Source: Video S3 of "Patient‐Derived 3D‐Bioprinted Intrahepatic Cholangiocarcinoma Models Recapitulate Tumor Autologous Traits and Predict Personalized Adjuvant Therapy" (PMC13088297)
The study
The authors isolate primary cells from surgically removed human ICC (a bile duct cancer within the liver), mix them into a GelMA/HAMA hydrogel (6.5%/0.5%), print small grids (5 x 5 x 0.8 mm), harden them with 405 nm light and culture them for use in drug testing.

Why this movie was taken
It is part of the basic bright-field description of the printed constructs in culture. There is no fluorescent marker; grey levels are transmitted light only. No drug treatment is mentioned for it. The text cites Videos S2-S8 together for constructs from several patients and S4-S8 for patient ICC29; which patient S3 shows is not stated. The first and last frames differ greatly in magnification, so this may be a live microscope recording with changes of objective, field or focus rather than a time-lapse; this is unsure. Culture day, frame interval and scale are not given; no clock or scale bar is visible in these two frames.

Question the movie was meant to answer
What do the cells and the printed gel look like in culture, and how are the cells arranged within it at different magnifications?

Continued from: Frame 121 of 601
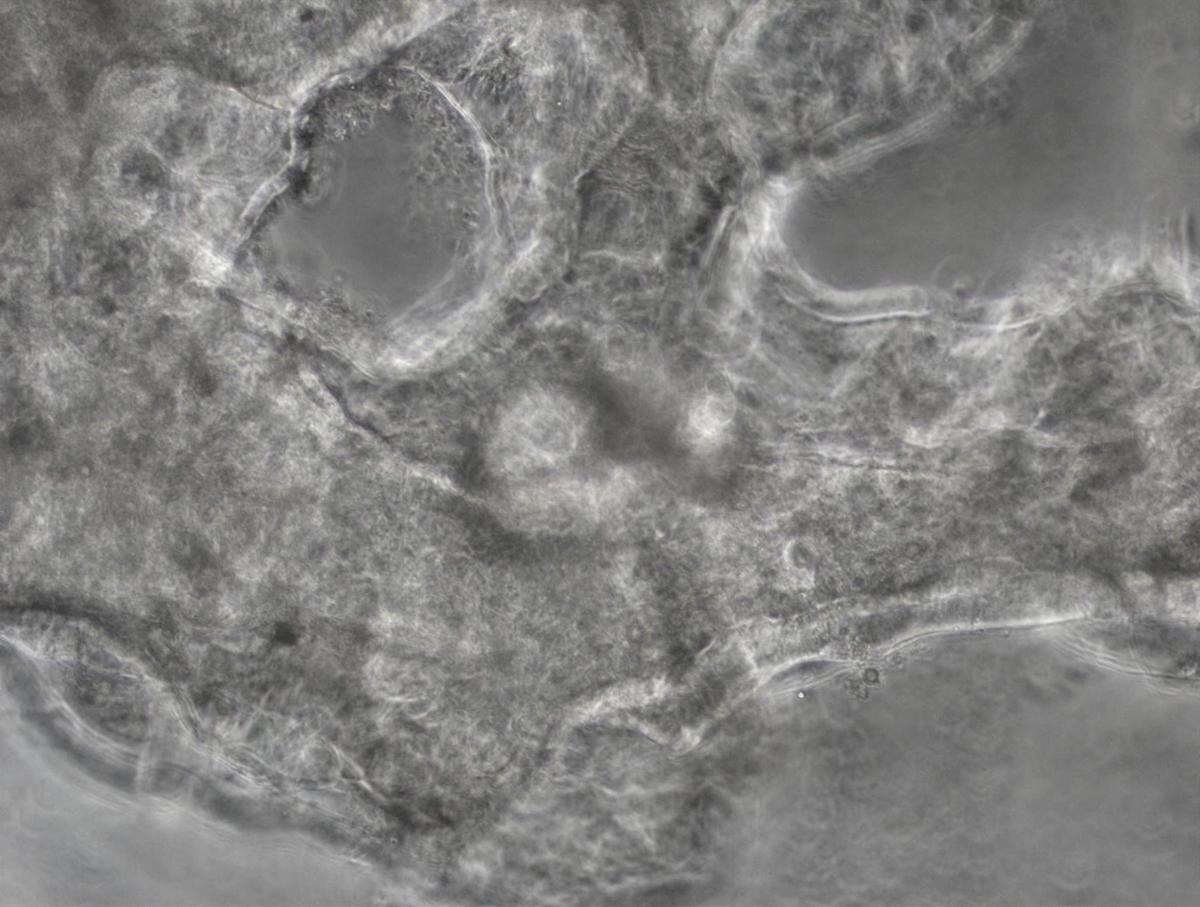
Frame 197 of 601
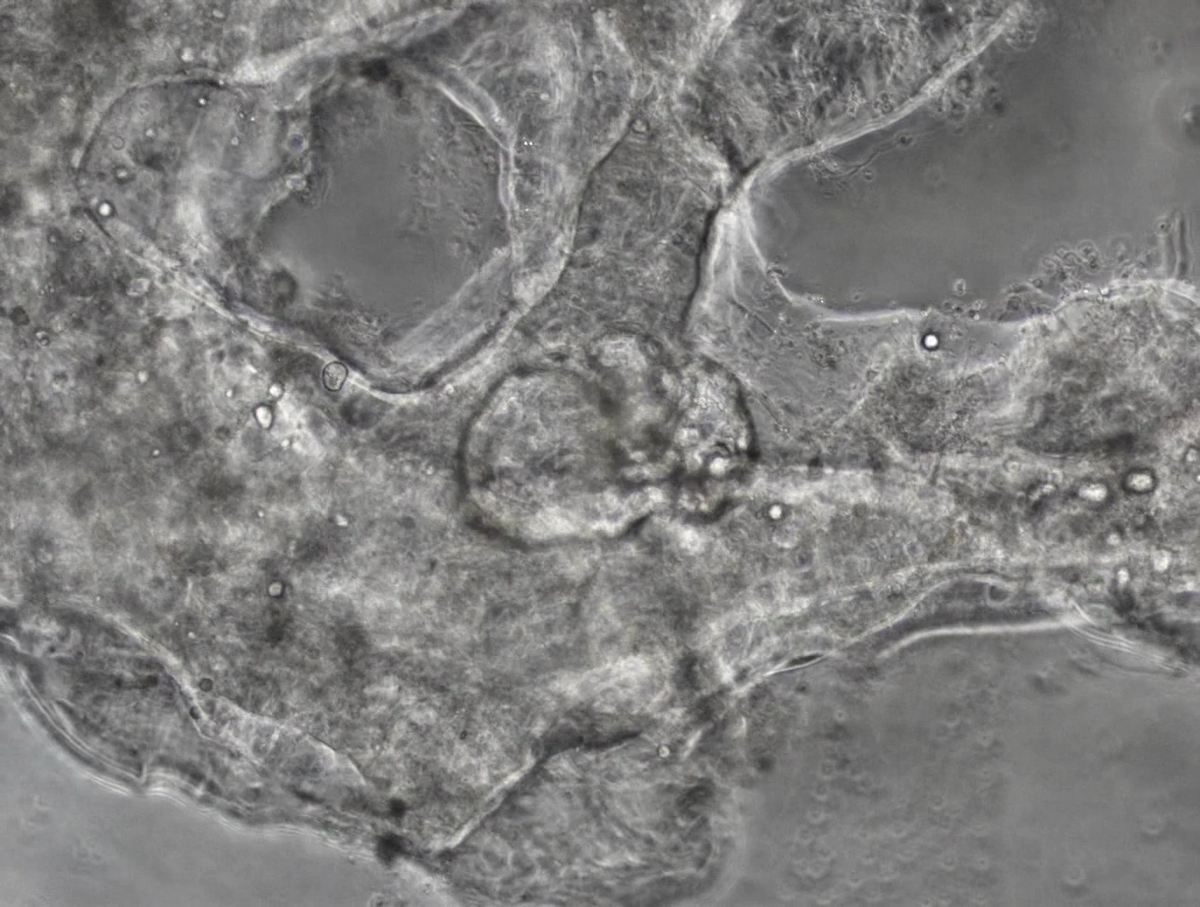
The printed tumour tissue does not itself change; the focus moves through its depth, away and back, then on to a new plane, showing that its contents are layered. Discrete round, refractile bodies appear within the strands and sharpen at different depths, as expected of single tumour cells or small clusters held apart by the gel, though small bubbles or lipid droplets would look similar.

The pale patches in the junction resolve into one sharply bordered, lobed body, the same one outlined in the first view, with smaller round bodies crowded at one end. It could be a compact tumour-cell aggregate, but a gel cavity or trapped bubble remains possible, and no epithelial wall or duct-like lumen is proven.

A thin gel sheet spans the elongated pore's tip, and rounded bodies cluster along its edge beyond, supporting the idea of cells near medium. They came into focus within this sweep, so they did not grow or migrate there.

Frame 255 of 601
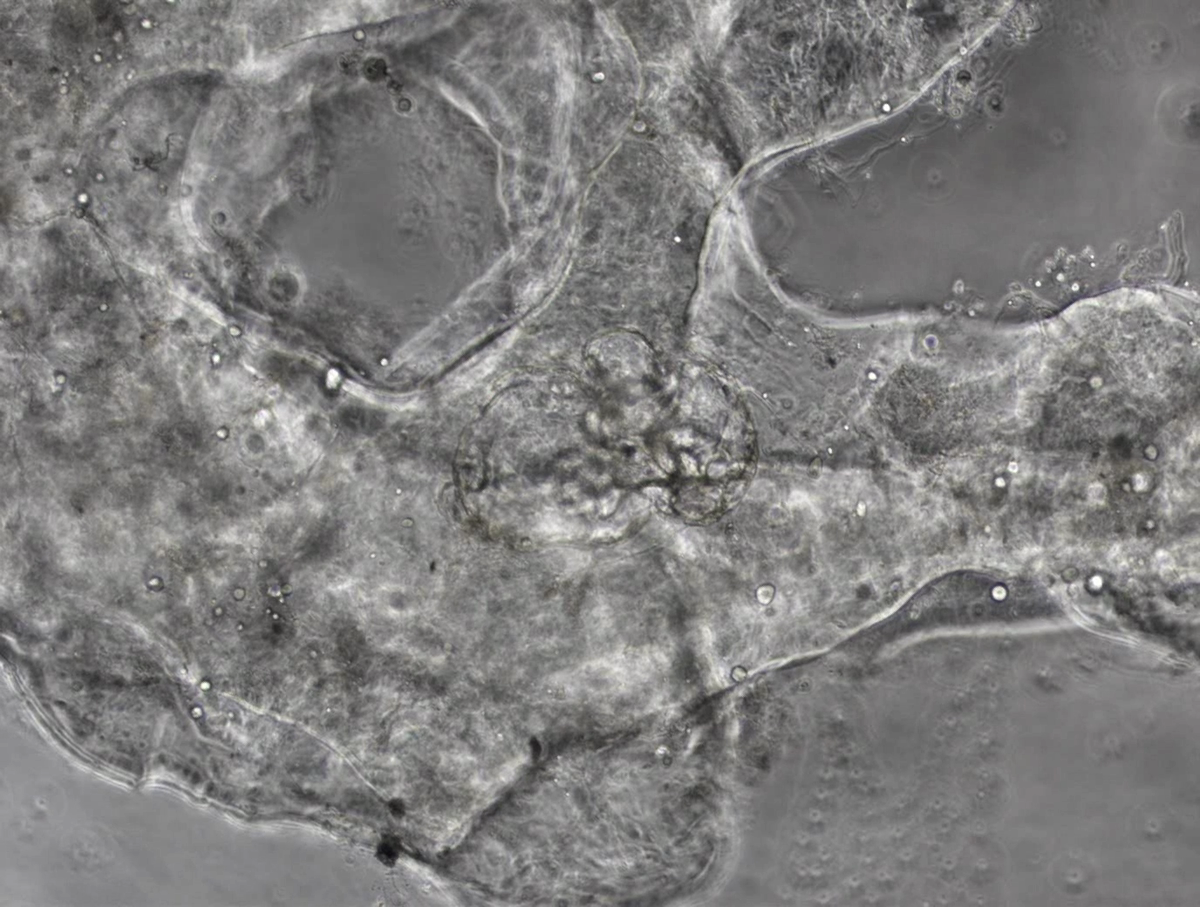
The printed tumour tissue does not grow or move here; the focus moves gradually to another depth and then holds, with pores and strands keeping their places. The lobed body in the junction now resolves into several thin-outlined lobes, with rounded, tightly packed compartments where they meet. A gas bubble would normally have a heavy dark rim and an empty interior, so a single trapped bubble now looks less likely. A multilobed tumour-cell cluster, perhaps partly hollow, fits better; in other work, bile duct epithelium and its tumours can form cystic organoids by moving fluid into a lumen. A folded gel cavity could look similar, and no cell layer or lumen is shown.

Different round, refractile bodies sharpen along strand edges and within the gel, supporting scattered cells at several depths. Most lack obvious protrusions, which suggests little spreading, probably because the mesh confines them or adhesion is limited, though dead cells and droplets are also round. One exception lies in the gel beside the small pore, where fine threads run out in two directions from a pair of round bodies; these could be long cell processes, or cracks and folds in the gel that happen to meet there.

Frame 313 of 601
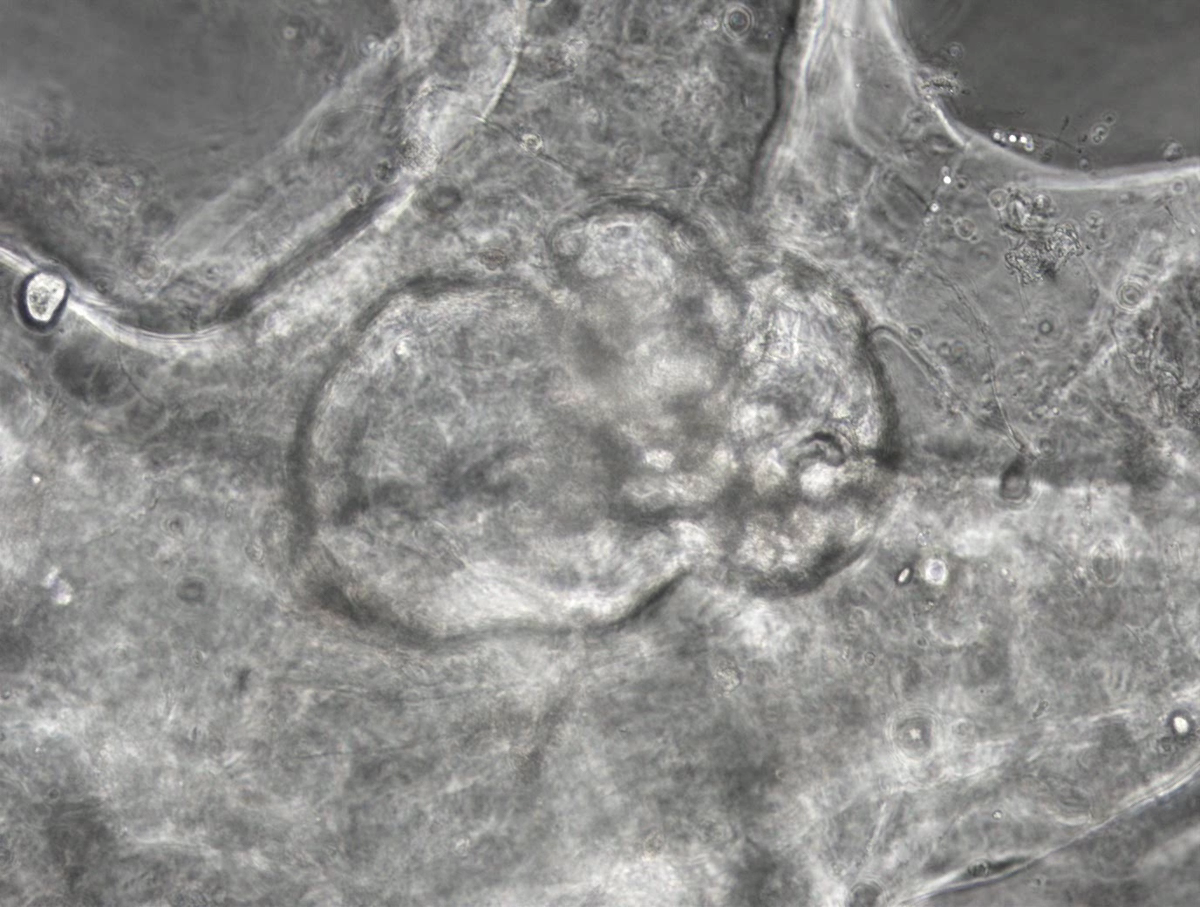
The printed tumour tissue does not grow; a switch to roughly twofold higher magnification enlarges the lobed body and the spacing of its surroundings together, and both then hold still. The body's organisation is uneven: its largest lobe is broad and translucent, with fibrous texture like the surrounding gel, while rounded, refractile compartments pack into the smaller lobes. That makes a solid tumour-cell mass unlikely. A thin-walled cyst with cells gathered at one end would fit, but so would a gel-walled cavity holding droplets or debris. The broad dark border is partly defocus, and no row of epithelial cells lines it.

A better cell candidate is a grape-like clump of small granular bodies in the thin gel near the large pore, probably a loose tumour-cell cluster or fragmenting dead cells. Nearby, a fine thread ends at a dark, drop-shaped body, perhaps a cell with a long process, so my note on little spreading may not hold everywhere, though a gel fold could look alike. The heavy-rimmed, angular body at the small pore's edge now looks more like a particle or droplet than a cell.

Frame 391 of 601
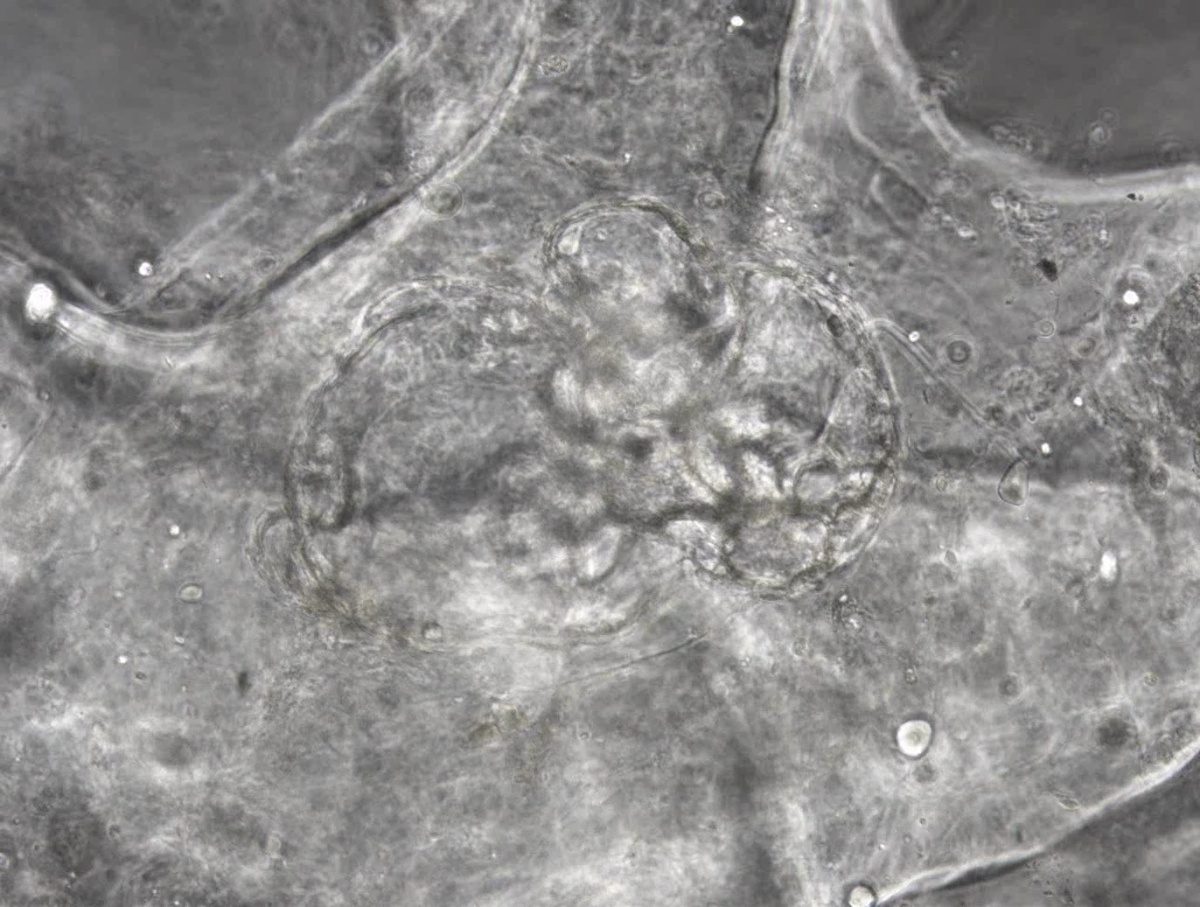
The printed tumour tissue shows no growth or movement. The focus sweeps away from the lobed body and back through its depth, and the same compartments blur and return with their arrangement intact. The body is therefore a three-dimensional, divided structure: around a crowded core of unequal, partly angular compartments, broad translucent lobes are bounded by thin, layered and locally beaded contours, which confirms that most of the earlier dark border was defocus.

Thin walls around clear spaces fit a multilobed cystic tumour organoid, and the beading could be flattened epithelial cells. However, many compartments are several times wider than the small round bodies nearby and share irregular walls, so I would not count them as single cells; folded or foamy gel, or degenerating tissue, could look the same. No nuclei or cell junctions are resolved.

The grape-like clump fades because it lies at another depth, not because it dispersed. The drop-shaped body now looks clear and thin-walled, with its thread no longer distinct, which weakens my suggestion of a cell with a long process.

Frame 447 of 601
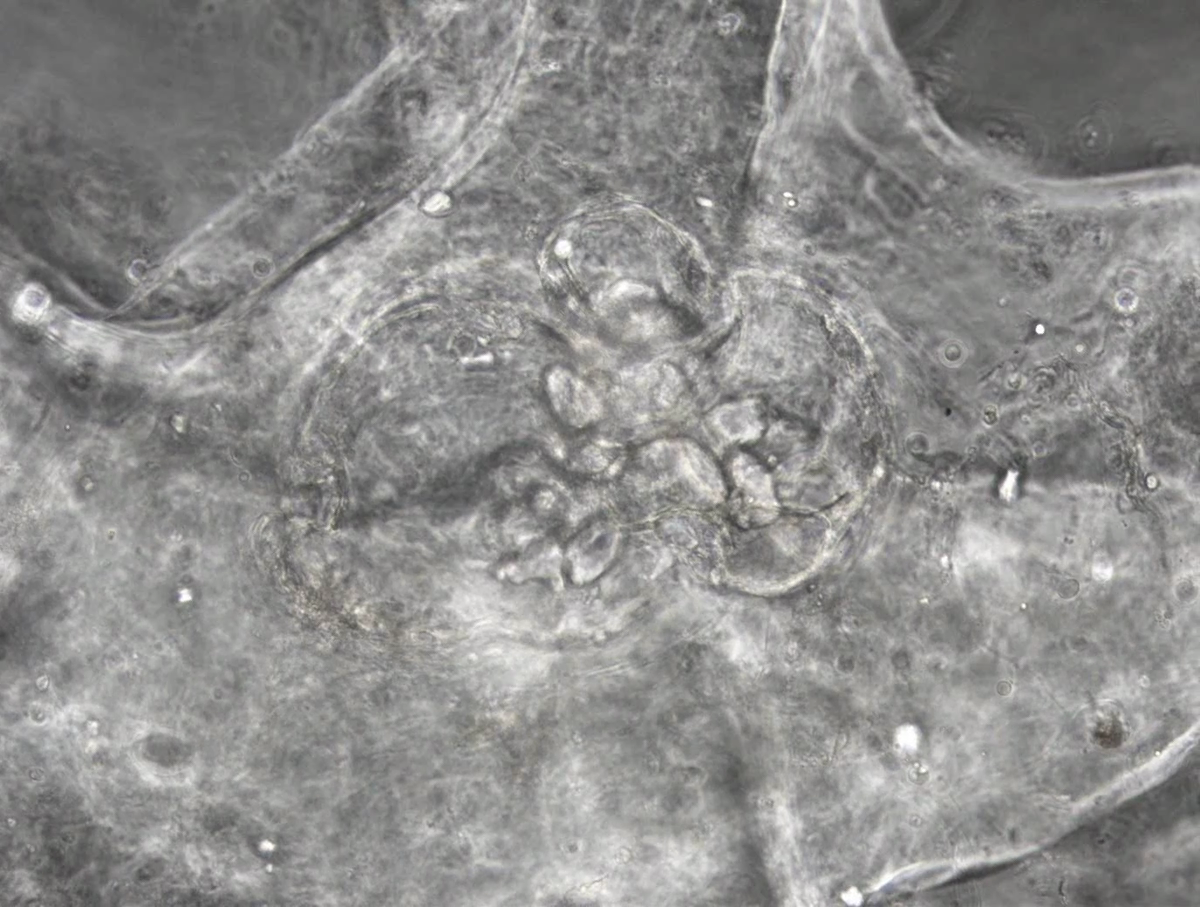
The printed tumour tissue does not grow or move; the focus goes briefly toward the rim, returns, passes on into the core and holds there, with a small slip of the whole field at the end. The lobed body's outline and the gel strands keep their arrangement. At the core level the body separates into smooth-edged, oval to angular compartments that press against one another. They look like closed pockets rather than a uniform cell mass.

The large lobes are bounded by thin walls, and one small lobe by a sharp, continuous contour, with gel-like texture visible through them. Flattened tumour epithelium around several fluid-filled lumens could look like this, as could a partly collapsed, folded cyst. The pockets show no clear nuclei or granular cytoplasm, and most walls look too thin to show a cell layer, so folded gel or foam-like droplets remain possible. However, other recordings of the same study also contain lobed, many-chambered bodies embedded in gel, which makes an accidental gel fold the weaker explanation here.

A dark, granular body near the lower gel edge and beaded chains beside the large pore are sharp at this depth. These could be small cell groups or debris, and their appearance shows position in depth, not new growth.

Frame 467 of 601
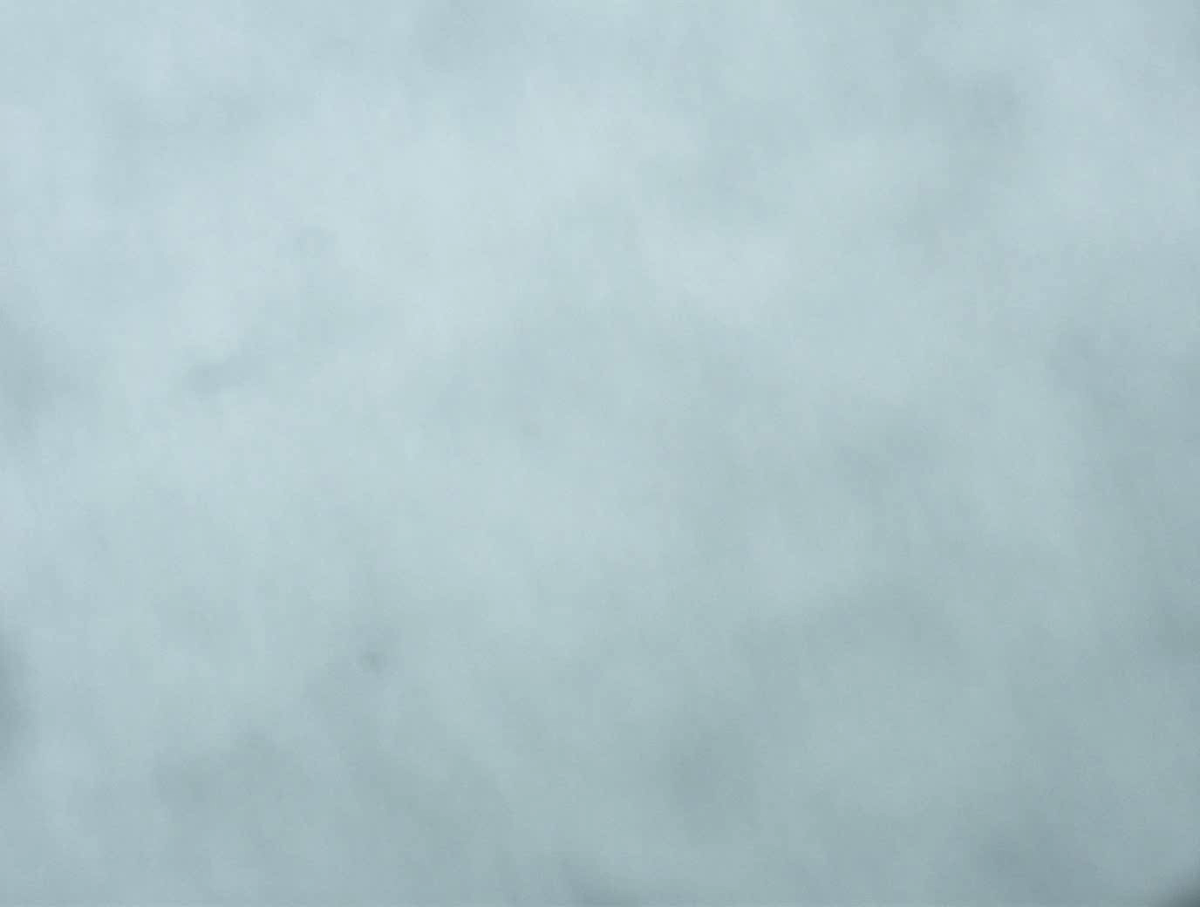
No biological change can be read from this interval, because the printed tumour tissue is no longer in focus. The lobed body, its packed compartments and the gel edges vanish together within a few frames, the field then goes fully black, and a curved dark edge crosses a dim field before the light returns. Cell death, gel breakdown or dispersal of a cluster would not erase every structure at once. A large focus shift followed by a change of objective explains it, as in the similar blackouts before frame 95 and before the twofold enlargement, so the tissue is probably intact but out of focus.

The soft shadows now visible could be thick gel or cell-dense regions far from the focal plane, but they show nothing about cell number, arrangement or viability. Whether the compartments are tumour epithelium or gel pockets stays open.

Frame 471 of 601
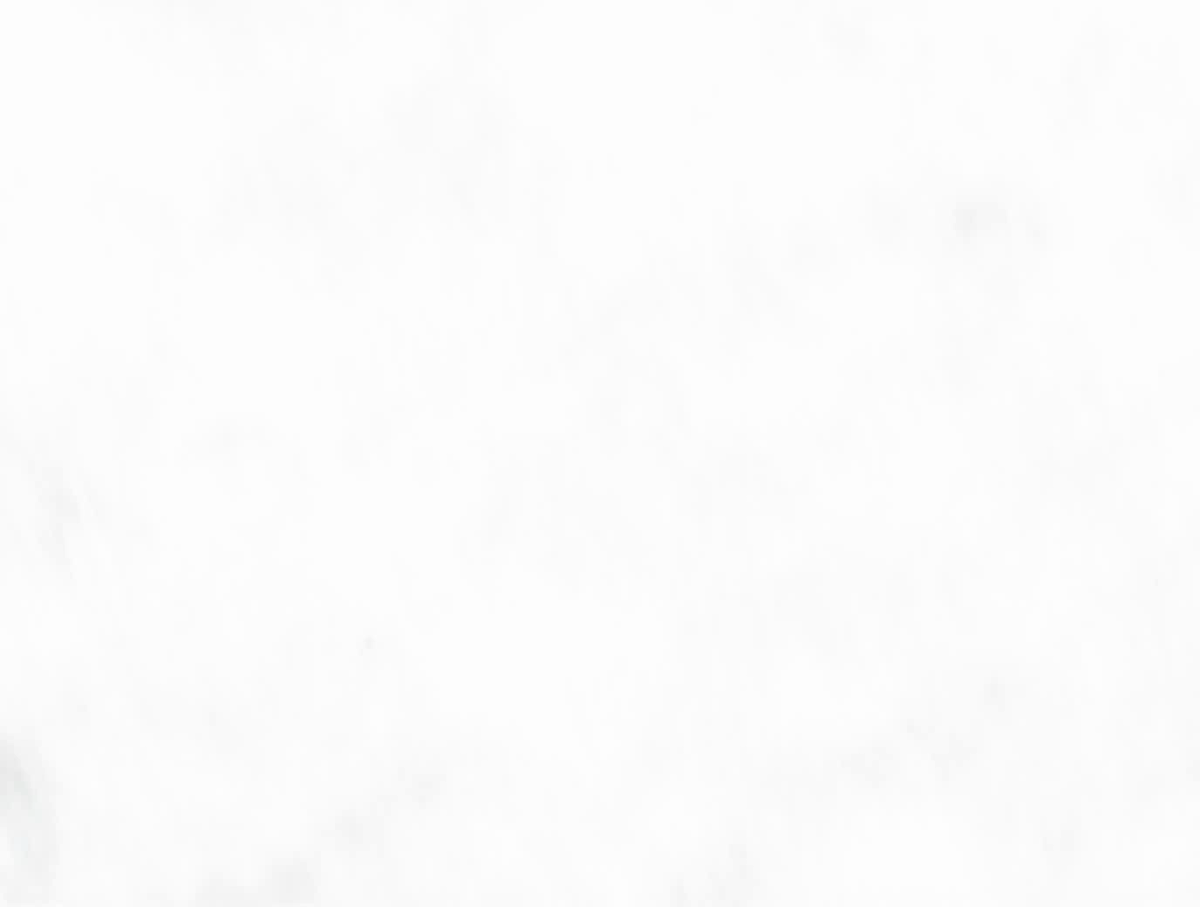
The printed tumour tissue shows no readable change of its own: within four frames the field turns almost white, which is far too fast and too uniform for cells to die or detach, or for a crosslinked gel to dissolve. Overexposure while the camera adjusts explains it better, as with the earlier paleness that reversed by frame 121. It fits the change of objective suggested in the last note.

Faint, soft shadows survive the glare, some in a loose broken line, so something in the light path still absorbs or scatters light, probably out-of-focus gel with its contents. They do not clearly match the previous shadows, and with highlights saturated, thin gel or translucent cells would be lost first. The whiteness therefore cannot be read as cell-free space, and the shadows cannot be counted as tumour clusters. Whether the lobed body is epithelium or gel pockets remains unresolved.

